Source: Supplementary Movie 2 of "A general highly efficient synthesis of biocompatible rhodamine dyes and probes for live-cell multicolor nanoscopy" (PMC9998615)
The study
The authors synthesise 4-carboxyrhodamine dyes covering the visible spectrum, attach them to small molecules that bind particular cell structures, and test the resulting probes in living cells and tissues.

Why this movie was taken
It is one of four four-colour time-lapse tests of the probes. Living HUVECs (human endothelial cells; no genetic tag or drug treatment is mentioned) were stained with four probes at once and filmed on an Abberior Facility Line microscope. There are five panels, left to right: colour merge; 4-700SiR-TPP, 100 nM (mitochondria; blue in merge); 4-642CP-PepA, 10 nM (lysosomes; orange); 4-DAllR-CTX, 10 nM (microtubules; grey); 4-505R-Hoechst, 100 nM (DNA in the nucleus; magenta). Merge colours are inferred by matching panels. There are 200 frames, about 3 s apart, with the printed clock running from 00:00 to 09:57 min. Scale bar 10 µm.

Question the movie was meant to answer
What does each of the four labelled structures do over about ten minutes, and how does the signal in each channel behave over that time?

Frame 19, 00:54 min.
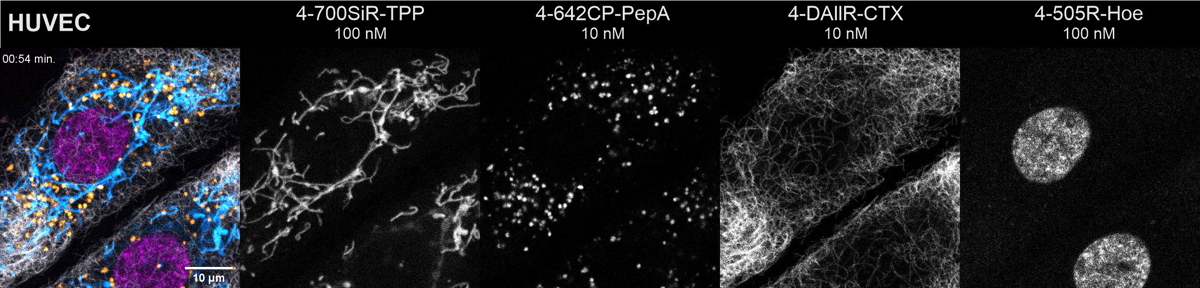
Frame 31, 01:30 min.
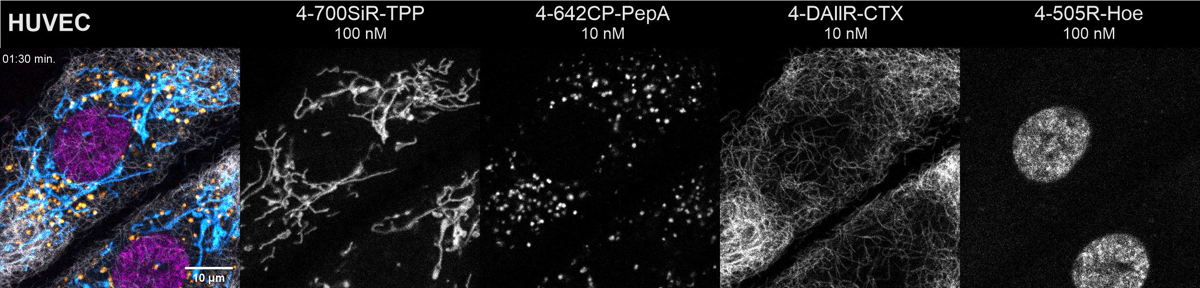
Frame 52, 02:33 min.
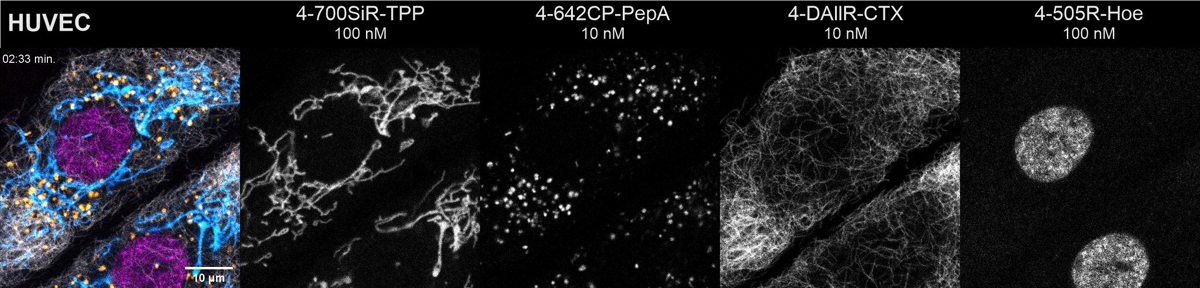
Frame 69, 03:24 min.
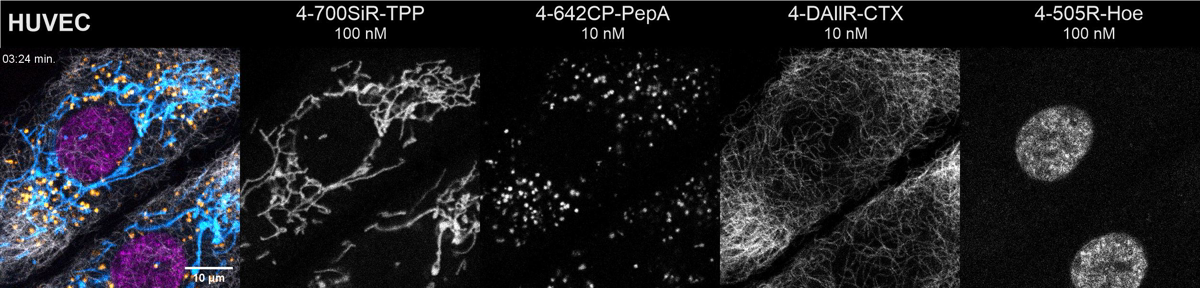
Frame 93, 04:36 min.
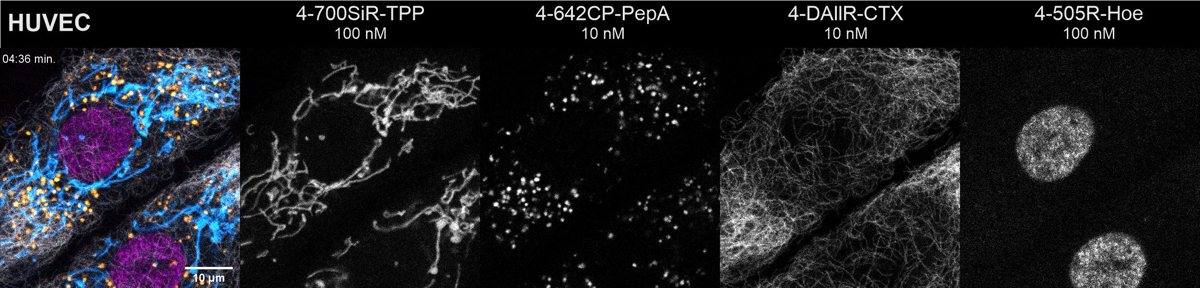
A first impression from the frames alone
One mitochondrial unit loses and regains TPP twice while close neighbours stay loaded. Seen: the arm and trunk hold TPP until 00:45 and are mostly empty by 00:54, with a cytoplasmic haze. They are refilled by 01:30, empty again between 05:27 and 05:33, and are largely refilled by 06:48. Short mitochondria beside them and the upper cell keep their signal. Known: TPP cations distribute by membrane potential, and connected matrix can behave as one electrical unit. Inference: these are two whole-unit, reversible depolarisations. Recurrence in one unit points to a local weakness such as a leak, a transition-pore opening or an overloaded dye-light dose. Bleaching cannot explain a signal that returns.

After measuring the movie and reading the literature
Mitochondria briefly lose and regain their charge
In a ten-minute movie of two living blood-vessel cells, one long branched mitochondrion spilled its charge-driven dye and took it back twice, and a mitochondrial strand in the neighbouring cell did the same once, while separate mitochondria beside them stayed bright.

What is missing comes first: there is no matrix marker, uncoupler, light series or z-stack, and no second HUVEC movie. The cause is therefore untested, and counts are 3 visible events in 2 units, in 2 cells of 1 movie.

In the lower cell a long mitochondrion, a horizontal arm with a downward trunk, almost vanishes twice and returns. The trunk falls from 180 to 44 grey levels over frames 16-20 and is refilled by about frame 31; it falls again from 177 to 46 over frames 110-112, stays empty for nearly a minute and refills from frame 131-132. Arm and trunk move together, even in a partial rebound. Of the first loss area, 98% lies within 4 pixels of the second; the second is larger, so the unit had remodelled or its visible extent had grown. Separate mitochondria in the same cell remain loaded.

The first reader said the upper cell kept its signal. It did not entirely. A strand beside its nucleus drops from 125 to 32 between frames 22 and 28 and recovers over roughly 30 s or more, while the adjoining limb stays bright. I missed this at first and found it from the rise of dye in that cell's nucleus.

That nuclear haze is the strongest test. It steps up by 13%, 20% and 14% in the cell whose unit empties, against about 1.5% noise, and falls on refilling. Movement out of focus or bleaching would not do this. Microtubules and lysosomes stay in focus in events 1 and 2; event 3 is less secure on focus. One further haze step of 16% in the lower cell, frames 60-66, has no emptied unit in view. Most of that cell is off-frame, so an unseen unit is plausible but not shown.

I commit to reversible depolarisation, about 93%. A permeability-transition flicker, light-triggered or spontaneous, is my first guess at the trigger. The claim of a local weakness in one unit is weakened, because a unit in the other cell did the same within about 20 s.

None of four nuclei in the other three movies shows a haze step above 4.8%. They are other cell types with other settings, so this is not a clean control.

The paper says only that these movies show dynamics with minimal bleaching, and the supplements I searched and Supplementary Fig. 27 do not show it. Repeated flickers that outline discrete mitochondria are published (PMC4655370; also PMC4244163, a check, and PMC3981180). What remains new is the cell, probe and setting: a useful caution that this probe follows potential, not a new phenomenon.

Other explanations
Movement out of focus (about 0.03). For: no z-stack; event 3's strand lies beside the nucleus. Against: same-cell haze in 3 of 3 events; microtubule sharpness at arm and trunk is little changed in events 1 and 2; ghost in place. Microtubule mean at event 3's strand changed from 25 to a peak of 34 at frame 28 and fell back to 24, so focus is less well excluded there.
Bleaching with re-staining (about 0.01): cannot raise same-cell haze or act on one unit.
Display, splice or laser step (below 0.01): no duplicates. The DNA trace does step down at frames 26 and 59, near event 3's trough and the unexplained haze step, but not at events 1 or 2; a scan-wide TPP step is not seen and adjoining mitochondria are unchanged.
Change in dye binding or quenching without depolarisation (about 0.03): not excluded by an independent probe.
Cell-wide depolarisation: excluded, neighbours stay loaded.

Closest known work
PMC4655370 (opened by passages), the nearest: photo-induced TMRE flickers starting after 2-3 min of light outline electrically discrete mitochondria and repeat in the same mitochondrion with the same size, including large networks. Differs: smooth muscle and other cells, TMRE, deliberate light stress. What is left as new: HUVEC, the far-red 4-700SiR-TPP probe, low-power four-colour imaging, and onset within the first minute.
PMC4244163 (opened by passages): cyclosporin-sensitive TMRM efflux and re-uptake in mouse myotubes.
PMC3981180 (opened by passages): transient potential drops with pH flashes spreading along contiguous mitochondria, dependent on OPA1.
PMC8278022 and PMC3228761 (abstracts only): spontaneous transient depolarisation of individual mitochondria is widely observed, including in astrocytes without change in neighbours.
PMC125942 could not be read.

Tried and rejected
Trunk swelling: in event 1 rows 209-215 broadened from about 2.7 to about 5 px (one fit 9.5 at very low signal), rows 206-209 did not; not relied on. Uptake of released dye by neighbours: the short mitochondrion did not brighten in the fall, and a small moving one rose from about 124 to 171; unproved. Gap-box rise at frames 115-120 is a crossing fragment, though gap pixels that stay dim also rose slightly in both events, 4.3 to 4.8 and 4.7 to 5.6, perhaps from scatter or cell edge. Upper-cell drift I first set aside in a check proved to be event 3. Movie 4 dips at frames 65-76 look like motion.

